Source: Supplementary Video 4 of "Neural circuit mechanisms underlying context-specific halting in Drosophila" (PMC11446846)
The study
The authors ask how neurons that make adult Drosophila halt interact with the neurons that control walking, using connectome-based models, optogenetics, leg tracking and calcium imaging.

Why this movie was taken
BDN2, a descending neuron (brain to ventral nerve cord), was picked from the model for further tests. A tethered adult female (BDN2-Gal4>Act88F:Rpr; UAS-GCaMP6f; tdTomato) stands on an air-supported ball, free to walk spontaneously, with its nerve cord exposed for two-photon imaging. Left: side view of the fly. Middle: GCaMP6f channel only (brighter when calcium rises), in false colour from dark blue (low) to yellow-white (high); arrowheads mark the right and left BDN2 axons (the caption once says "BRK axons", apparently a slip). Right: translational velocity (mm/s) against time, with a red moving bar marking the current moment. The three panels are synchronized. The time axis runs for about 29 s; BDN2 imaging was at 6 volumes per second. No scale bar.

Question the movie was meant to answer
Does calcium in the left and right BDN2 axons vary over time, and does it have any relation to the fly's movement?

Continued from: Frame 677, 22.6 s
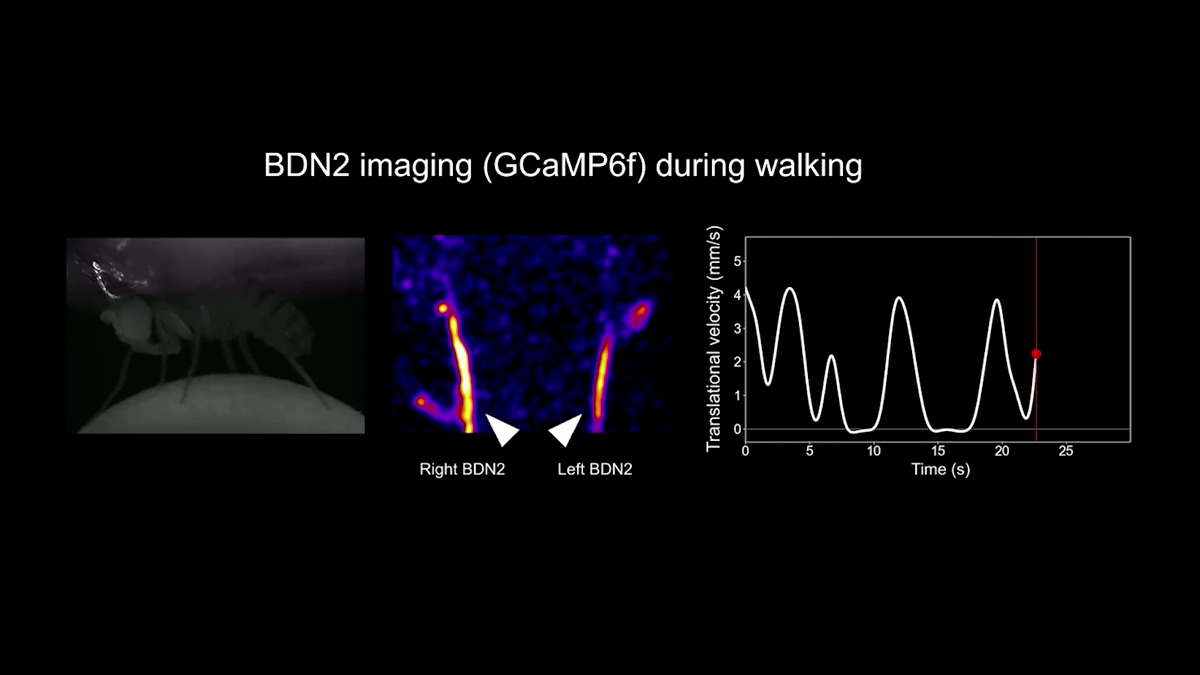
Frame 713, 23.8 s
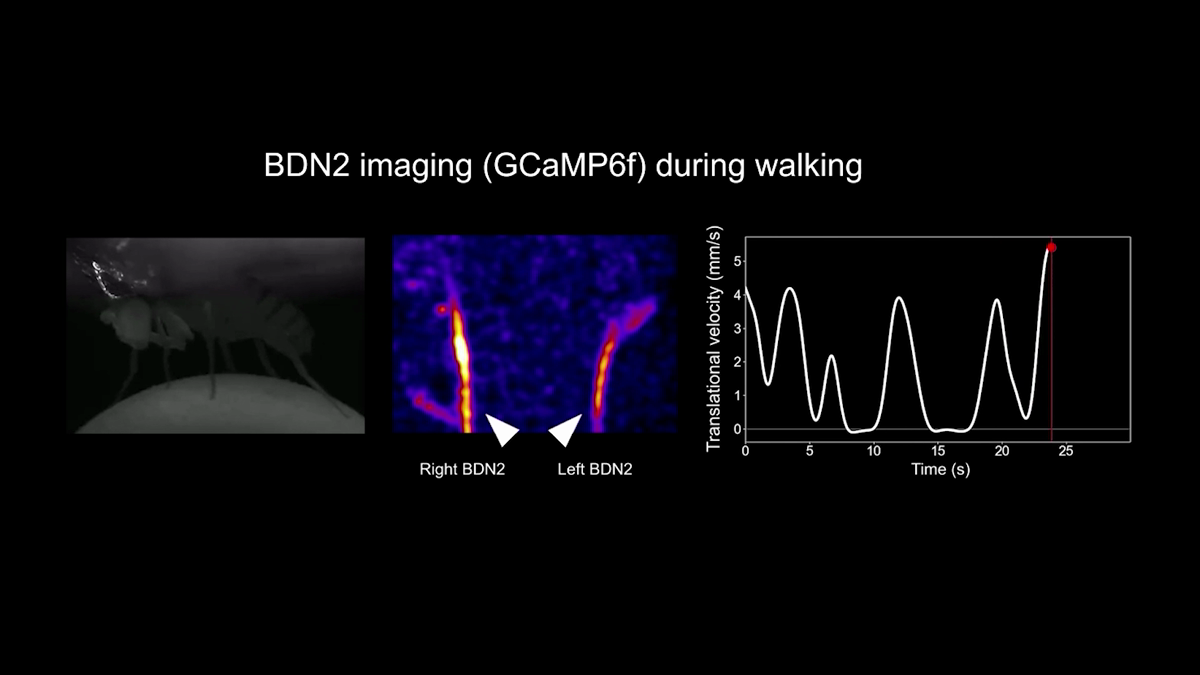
BDN2 stays strongly active on both sides during sustained, uninterrupted stepping, as the fly reaches its fastest walking so far. The front legs alternately reach and retract, and plotted speed climbs from 2.2 to about 5.4 mm/s, peaking near 23.7 s. The right axon stays near saturation. The left, which is better within the display range, is brightest near 23.1 s, brighter than in any earlier bout, and otherwise keeps a high plateau. Stronger BDN2 firing therefore accompanies faster walking here, although a long unbroken bout also lets both calcium and the smoothed speed build up.

At 23.8 s both axons are dimmer for one sample, but the bead dims with them and the upper right axon changes outline. A small focal shift during stepping probably explains this better than a fall in firing.

The bead appears continuous with the upper right axon from 22.8 to 23.2 s and then separates again. That could be overlap produced by the same kind of shift, so its identity remains open.

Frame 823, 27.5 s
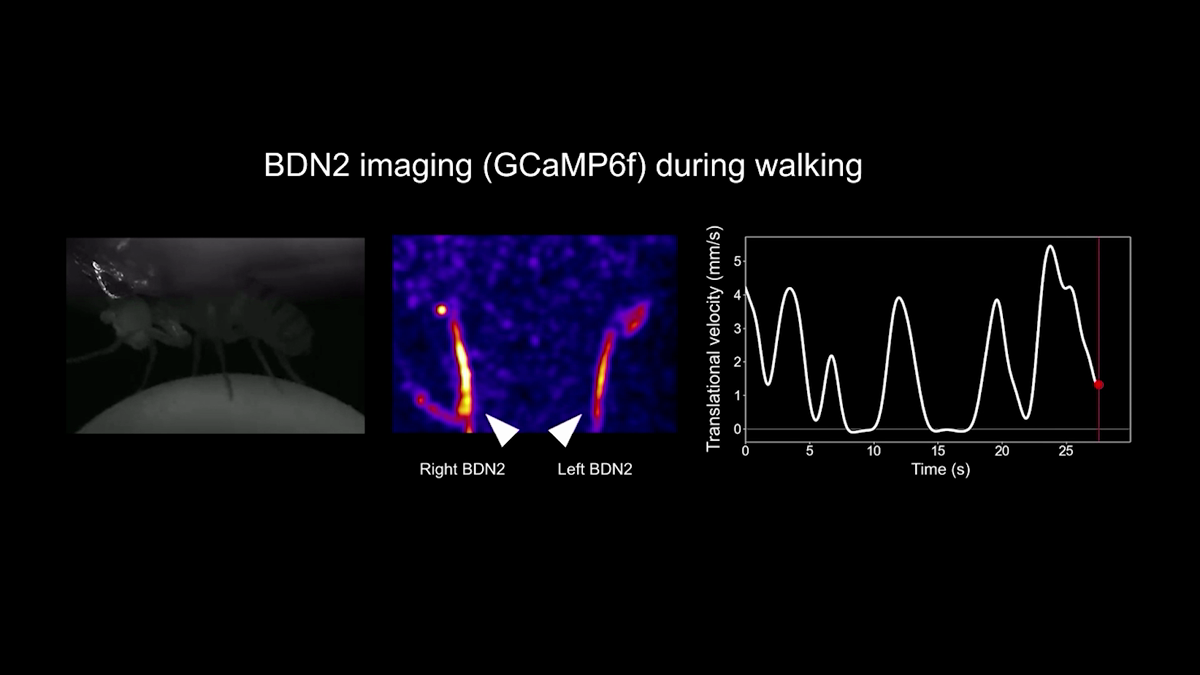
BDN2 stays active through continued stepping, then falls and recovers twice as the legs pause and resume. Both axons remain on their high plateau until about 25.0 s, although plotted speed has already passed its 5.4 mm/s peak. They dim at 25.2-25.5 s around a leg pause of about 0.3 s (25.4-25.7 s), recover near 26.0 s with a few more steps, and fall to near resting level by 26.7 s. The legs are still from about 26.3 to 27.2 s; when they move again both axons brighten within the same sample and are high at 27.3-27.5 s.

Plotted speed blurs this sequence into a shoulder near 4.2 mm/s at 25 s and a long decline to 1.3 mm/s. It still reads about 1.9 mm/s at 26.9 s, when no leg moves, so the bright axons at 27.5 s belong to a fly already stepping, not to a slow one.

In each pause calcium starts to fall before the legs are fully still, again suggesting that drive wanes first. The bead, the right side branch and the process beside the left axon stay bright at 26.9 s, so a general loss of signal is unlikely.

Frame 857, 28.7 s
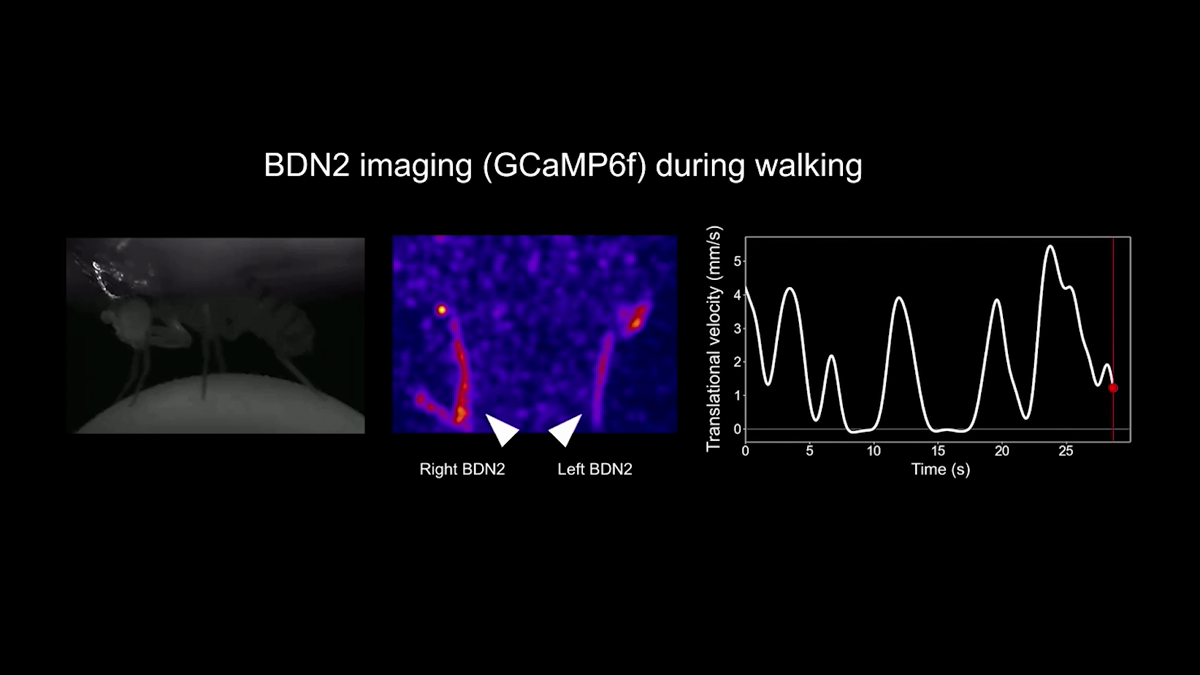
BDN2's brief reactivation ends together with an equally brief bout of stepping. The legs stop at about 27.9 s, after less than a second of movement. Both axons are already dimming by 27.7 s and lose about half their rise before the last step, a pace close to GCaMP6f's own decay, which suggests that a short burst had ended earlier. The left falls a little faster at first, perhaps because display saturation hid the right's initial decline; relative to their resting levels the two then fade similarly. The bead and the process beside the left axon stay bright, arguing against general signal loss.

Plotted speed rises from about 1.3 to 1.9 mm/s near 28.1 s and then falls to about 1.2 mm/s. That small peak arrives after the legs have stopped and is the delayed trace of the same bout, not a later response to BDN2.

Across the movie both axons vary together, are bright while the fly steps and dim while it stands, with starts aligned to within about one sample and declines beginning slightly before stops. That fits a shared forward-walking drive, but correlation alone cannot show that BDN2 causes walking here.

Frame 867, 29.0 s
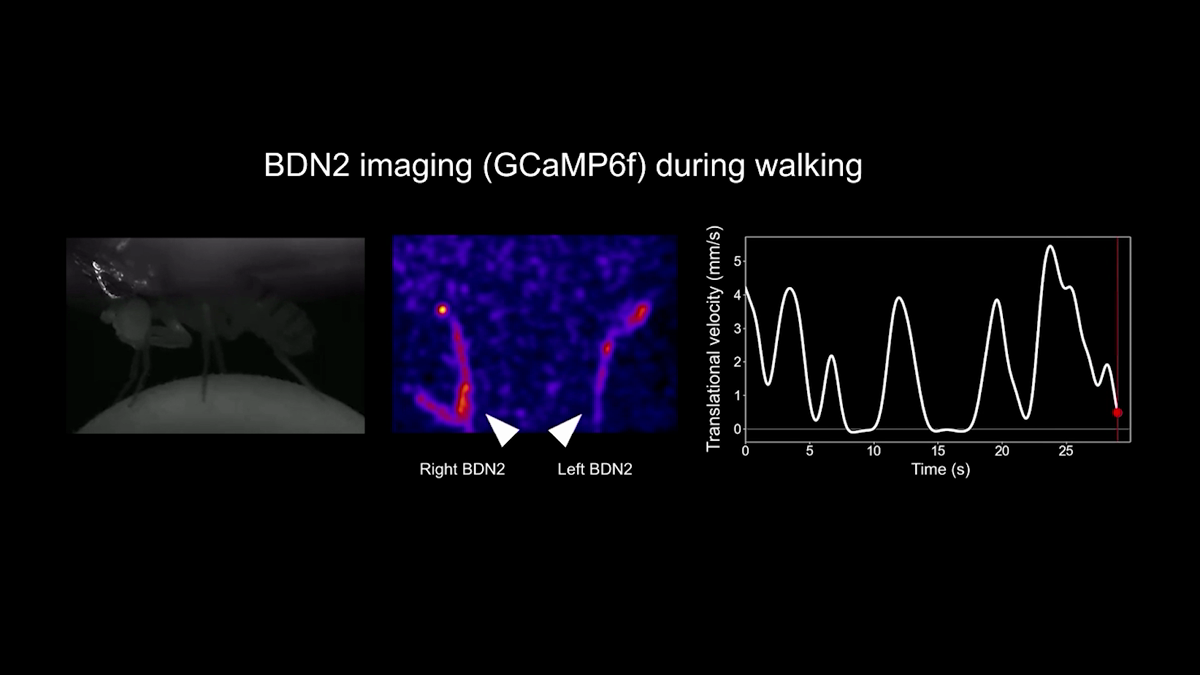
BDN2 stays at low activity on both sides while the fly stands still, as expected once the brief forward drive has ended. The legs have held one posture since about 27.9 s, so the plotted fall from about 1.2 to 0.5 mm/s is the tail of a smoothed trace rather than continuing steps.

The left axon is near its dimmest. The right keeps a moderate glow in its lower part, but that end also glowed during earlier rests, so it probably marks resting fluorescence, or the junction with the side branch, rather than residual walking-related calcium. Both axons are slightly brighter than during the long rests, but so is the background. At 29.0 s a small bright spot appears on the upper left axon; in one sample it could be noise or a focal shift rather than renewed spiking.

At that moment the process beside the left axon appears joined to it by a faint bridge, as in some earlier samples. It may be a BDN2 branch or simply overlap the axon, so its identity stays open.

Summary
BDN2 is a left-right pair of descending neurons whose axons carry brain signals to the nerve cord's leg circuits. GCaMP6f reports their spiking indirectly, through calcium entry and slower clearance. The fly alternates between stepping and standing still, and both axons follow. They were bright during the opening walk, dimmed around a leg pause at 0.5-1.1 s, held a plateau while the fly walked from about 1.1 to 4.1 s, and dimmed again as the legs stopped. A short bout at 5.5-6.5 s brought a short, weaker activation. During rest (about 6.5-10.2 and 13-17.7 s) both stayed dim, even when a hind leg moved near 14.1 s, then brightened as walking resumed. They dipped and recovered around a brief pause near 19.4-19.8 s, were low while the legs stood still at 20.6-22.0 s, and were brightest in the longest, fastest walk (22.0-25.4 s, up to about 5.4 mm/s). Further pauses near 25.5 and 26.3-27.2 s were again matched, and the movie ended with the fly standing and calcium low. BDN2 probably supplies a shared forward-walking drive.

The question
Yes: calcium varies over time in both axons, together (left-right correlation about 0.97), and is clearly related to movement. On the display scale the pair averages about twice as bright while the legs step as while they are still. The closest relation is with stepping itself, seen in the side view (correlation about 0.85 with essentially no lag). Plotted speed gives the same relation (about 0.94) only when it is taken 0.5-0.6 s later, because the speed trace is smoothed and trails the legs by about that much: it still reads 2-4 mm/s just after the legs have stopped. Moments when calcium seemed high in a slow fly (1.7, 22.0 and 27.5 s) or low at a speed peak (19.6 s) are explained by this delay. Limits are GCaMP6f kinetics, six volumes per second, display saturation on the right and some tissue motion, as near 0.9 s. One fly's correlation cannot show that BDN2 causes walking, but in another movie of this study optogenetic activation of BDN2 set the still legs of a decapitated fly cycling, so BDN2 can drive leg movement.

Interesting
First, starts and stops differ. Calcium rises within about one imaging sample of the first step, but begins to fall a few tenths of a second before the last one, being about halfway down at or up to 0.2 s before the legs stop in eight stops. Drive may be withdrawn before the legs halt rather than being overridden by a brake in the cord alone. I am moderately confident, because the panels may be aligned only to a sample or so. Electrical recording with leg tracking, and silencing of halting neurons, would test it.

Second, BDN2 stayed quiet when a hind leg swung back and the stance shifted near 14.1 s, suggesting that it signals walking rather than any leg movement. This is a single event; calcium imaging during grooming and posture changes would test it.

Third, the two axons rose and fell together, suggesting common input or mutual coupling. I am confident of the synchrony, but only translational speed is shown, so left-right differences during turns may be missed. The bead beside the right axon and the process beside the left follow the axons only weakly and may be branches or other cells; the tdTomato channel and single-cell labelling could decide.

